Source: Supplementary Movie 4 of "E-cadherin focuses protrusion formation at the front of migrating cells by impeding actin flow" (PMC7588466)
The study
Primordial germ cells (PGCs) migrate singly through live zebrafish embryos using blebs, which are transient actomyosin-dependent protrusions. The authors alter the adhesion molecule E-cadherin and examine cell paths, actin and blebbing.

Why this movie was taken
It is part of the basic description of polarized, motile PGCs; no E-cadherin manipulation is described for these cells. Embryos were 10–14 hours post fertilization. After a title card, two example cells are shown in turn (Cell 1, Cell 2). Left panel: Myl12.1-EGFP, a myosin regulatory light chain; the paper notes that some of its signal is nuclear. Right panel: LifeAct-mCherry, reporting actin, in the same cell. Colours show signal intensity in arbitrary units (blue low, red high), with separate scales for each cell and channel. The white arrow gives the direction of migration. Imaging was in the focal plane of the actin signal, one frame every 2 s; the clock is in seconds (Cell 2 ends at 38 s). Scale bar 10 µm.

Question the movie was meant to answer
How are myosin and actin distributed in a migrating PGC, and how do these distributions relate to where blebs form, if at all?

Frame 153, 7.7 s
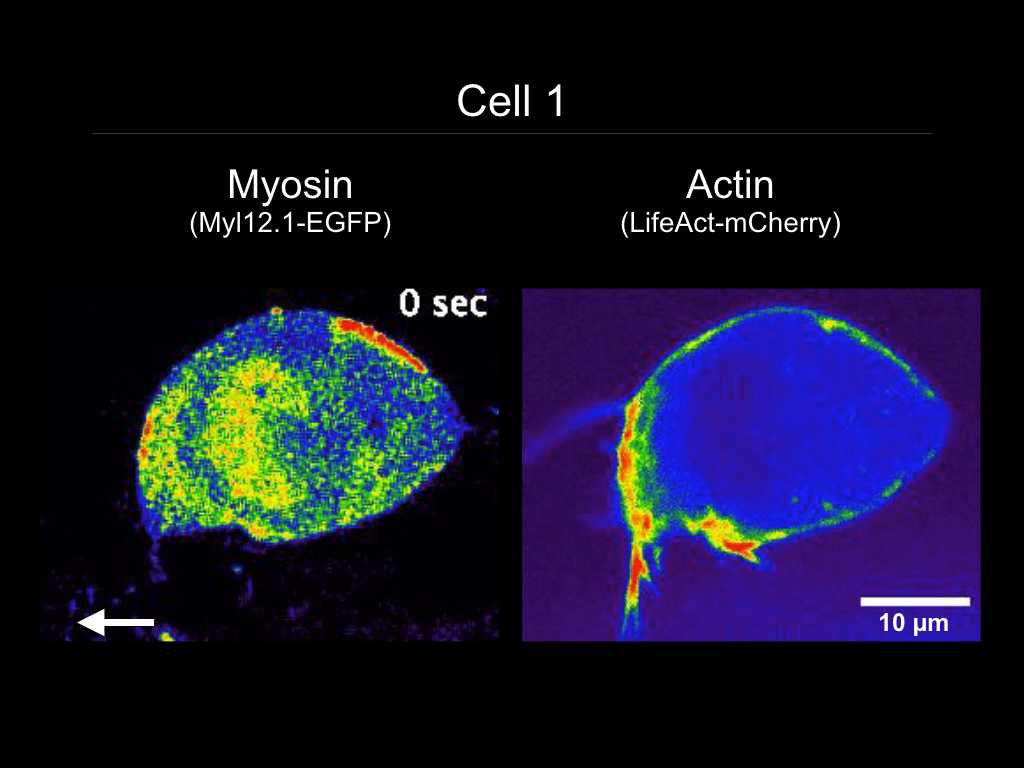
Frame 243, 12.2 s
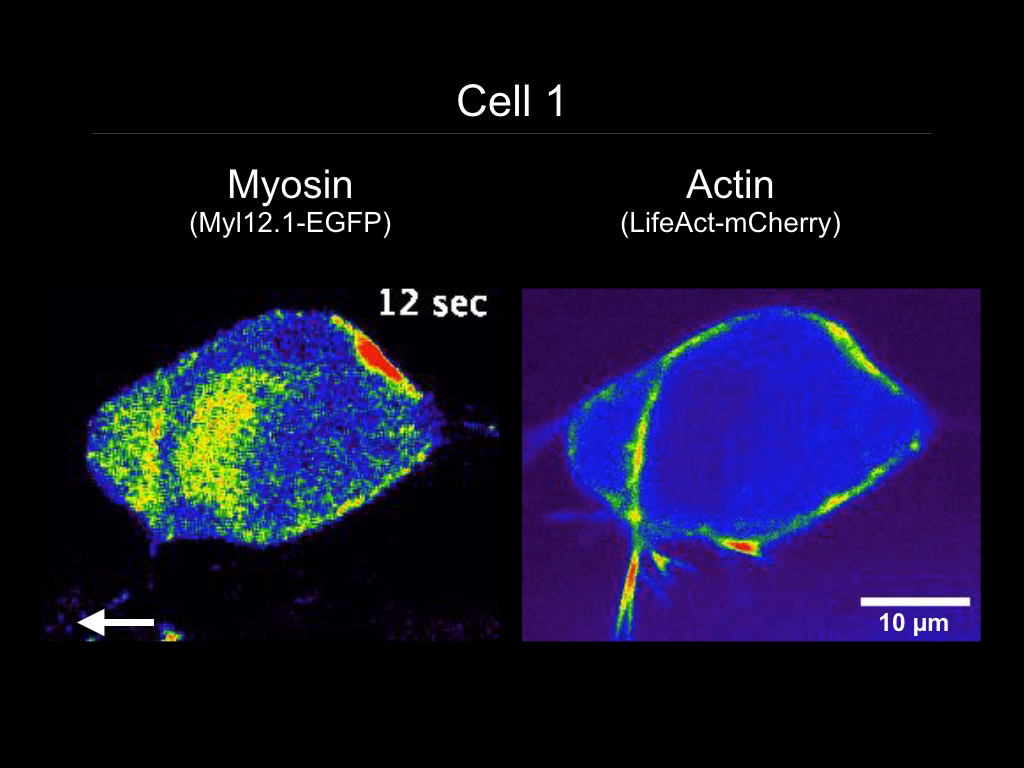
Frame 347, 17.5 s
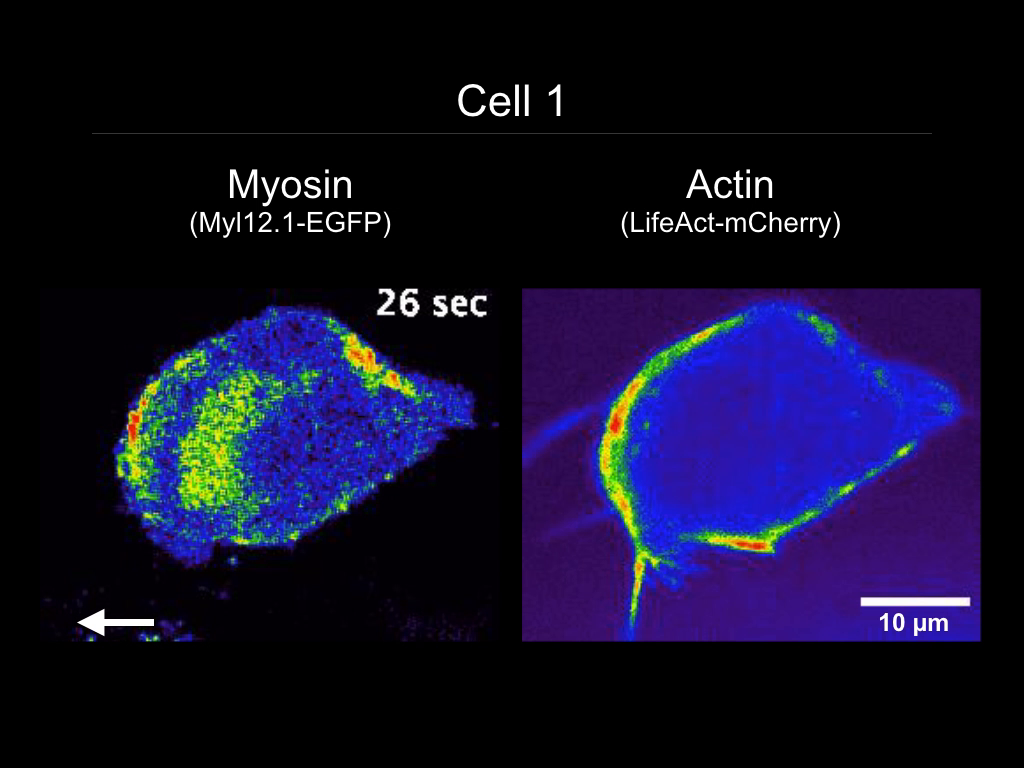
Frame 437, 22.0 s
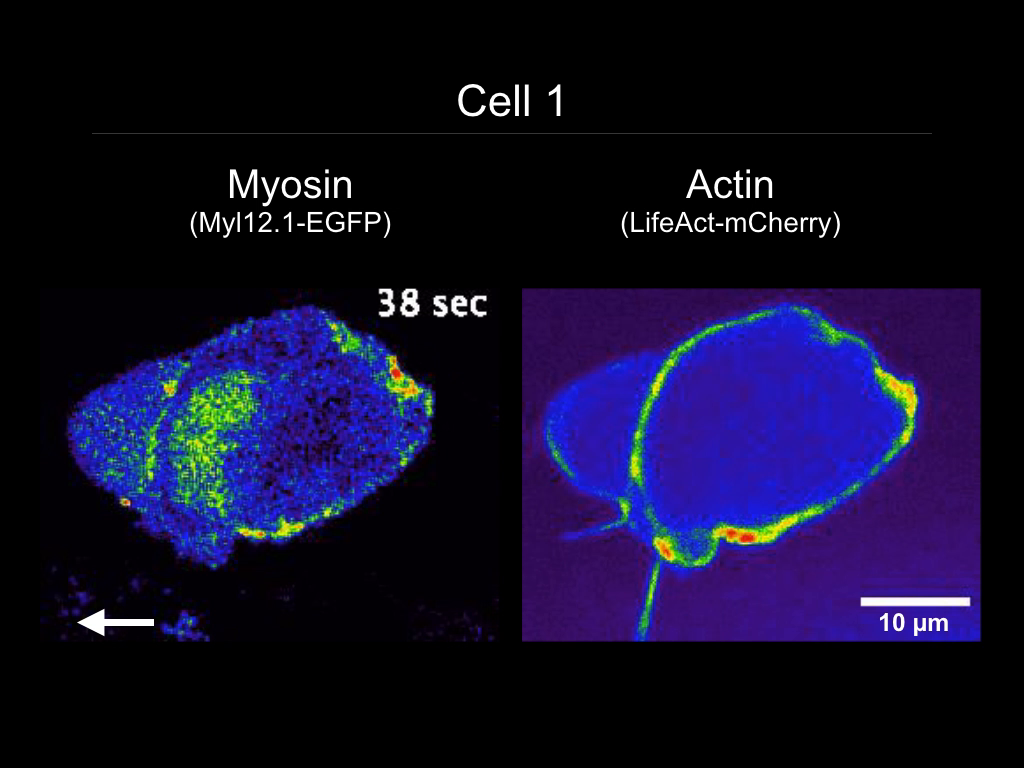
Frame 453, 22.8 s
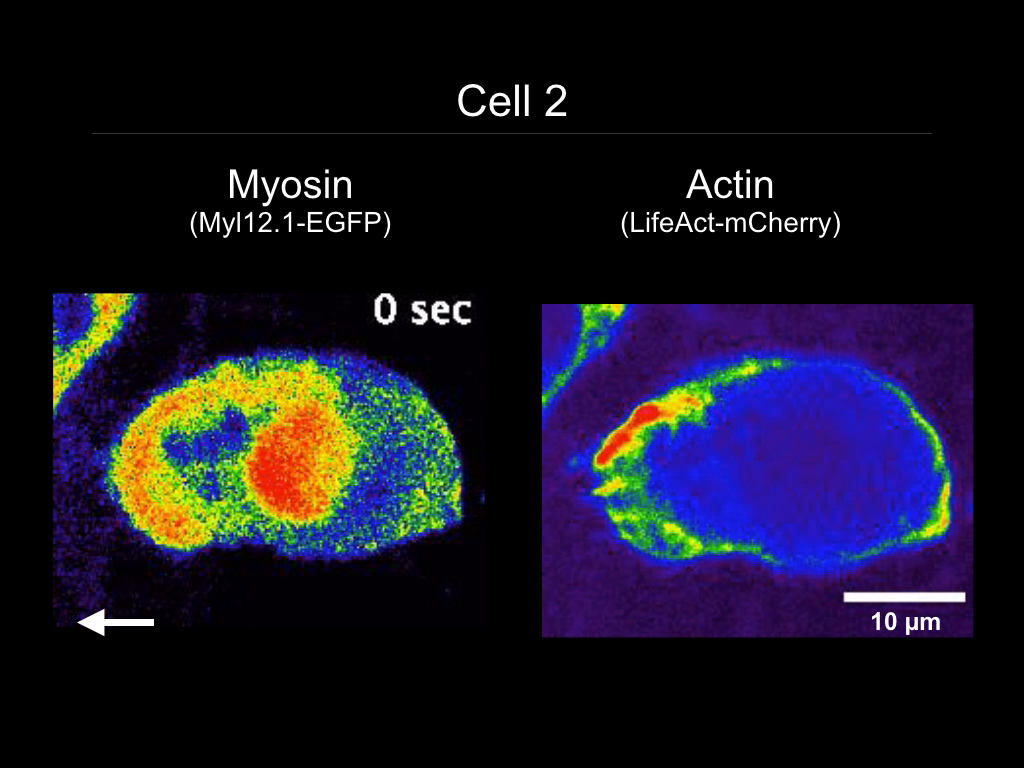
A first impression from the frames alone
Myosin leaves the abandoned cortex before actin does. Frames: after the first front bleb, a Myl12.1 remnant marks the old cortex at 8-12 s but is hardly separable from cytoplasm by 14 s, while the actin strand persists to about 22 s. After the second bleb, the strong Myl12.1 patches of 28-34 s fade to a weak line by 38 s, although LifeAct still forms a continuous band. The new rim shows the matching order at assembly: actin lines it by 10-12 s and myosin follows at about 16 s. Inference: losing the membrane may release motors or end their activation first, so the stranded cortex loses tension before it is dismantled. That could explain why it does not keep collapsing inward. Separate intensity scales, cytoplasmic background and bleaching limit the comparison.

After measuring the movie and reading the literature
Myosin may leave old front cortex slightly first
In one crawling zebrafish germ cell, myosin on the cortex left behind by two front blebs seems to fade faster than actin after background correction, but the difference depends on the background and time point chosen, and at the rear edge of the same cell myosin outlasts actin.

The tests that would settle this claim cannot be run here: a bleaching control, a membrane marker in the same cell, a motor-activity or tension readout, and many aligned blebs. What can be counted is two front blebs and one rear edge, all in Cell 1.

When a bleb forms, the membrane lifts off and leaves a sheet of cortex across the bleb base. The reader proposed that this sheet loses motors before filaments and so loses tension before it is dismantled. Actin is a sharp line on a dark interior; myosin is a weak ridge on bright cytoplasm, and its whole-cell signal falls 43% against 12% for actin. A visual order is therefore unsafe.

Measured above local cytoplasm and corrected for bleaching, myosin at the first bleb holds or rises slightly from 8 to 12 s, and is still clear at 14 s, when the reader thought it nearly gone. After that plateau it falls faster: to 34% at 16-18 s, against 58% for actin, ratio 0.58 [0.36-0.93], whichever colour map is used. The second bleb also leans this way, ratio 0.51 [0.22-0.72] from 34 to 38 s. So 2 of 2 front blebs lean towards the reader's order.

The lean is fragile. Against the inner cytoplasm alone, bleb 1 is borderline. With no background removed there is no faster loss of myosin at either bleb. In bleb 2 the 34 s baseline still lies partly outside the cell, and the two clean frames give 0.84 [0.35-1.19]. At the rear edge the order is reversed: between 16 and 30 s actin falls to 17% of its excess while myosin keeps 77%, though that patch starts near saturation and may not be fully detached.

At new rims the assembly order, actin then myosin about 4 s later, is complete at 1 of 4. The other three are compatible, but truncated, noisy or lacking visible myosin. It fits the known rebuilding of bleb cortex.

The paper shows only single time points, in Fig. 3a and Supplementary Fig. 7a, and measures none of this. The nearest study opened, 39 Dictyostelium blebs, found myosin accumulating in the actin scar before its complete degradation: like the early phase of bleb 1, unlike the claimed order.

I conclude that the fading is seen, the order at front blebs is possible but unresolved, it is not a rule for all detached cortex in this cell, and the tension mechanism is untested.

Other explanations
(a) At front blebs, after a plateau of some seconds, myosin really leaves faster than actin. For: ratio 0.58 [0.36-0.93] in bleb 1 and 0.51 [0.22-0.72] in bleb 2. Against: 2 events in 1 cell, sensitive to flank and baseline; Dictyostelium scars gain myosin. About 35%. The step from this to lost tension has no test here.
(b) Order depends on site or starting load. For: rear edge reversed. Against: 1 event, initially saturated patch, detachment from membrane not provable. About 15%.
(c) Channel offset or sequential capture: the myosin peak lies 0.1-0.5 um outside the actin ridge, so averaging along the actin trace may smear and weaken myosin. Partly allowed for by the search window. About 5% alone.

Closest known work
PMC9037949 (opened): Dictyostelium, myosin-GFP and LifeAct-RFP on the actin scar, 39 blebs in 19 cells, 2.14 s frames. Same measurement. It reports myosin accumulating before the scar is completely degraded, peaking within 12 s without a matching rise in F-actin: like the early part of bleb 1, opposite to the reader's order. Left as new: only a possible faster late loss of myosin at 2 front blebs of one zebrafish germ cell, and the rear contrast.
PMC3192770 (opened): myosin motor prefers stretched actin; cofilin severs stretched filaments less efficiently than relaxed ones. A possible mechanism, no blebs in the passages read.
PMC3989058 (opened): review; actin cortex assembles on a bare bleb and its contraction can drive retraction; it cites Charras 2006, which I searched for, did not find and did not open. The rim order is consistent with this and is not new in kind.
PMC12699424 (opened, abstract only): model with old-cortex disassembly. PMC8260996 (opened): PGC review, no such time course in the passages read.

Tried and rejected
My first draft called the order 'not real' because bleb 1 did not separate from an 8 s baseline; measuring from the 10-14 s plateau went against that and I withdrew it. Rejected: purely visual order (contrast confound); bleb 1 after 20 s (perinuclear gradient gives false myosin excess and the new rim approaches); Cell 2's side bleb (no myosin ridge on the base; actin strand visible to about 10 s); Movie 6 (no myosin). Measurements against the reader: checks (early rise), 35 (rear), 36 (no-background peaks, 38 v 36 s). Measurements against my preferred reading: a check (both flanks, both front blebs), a check (bleb 2).

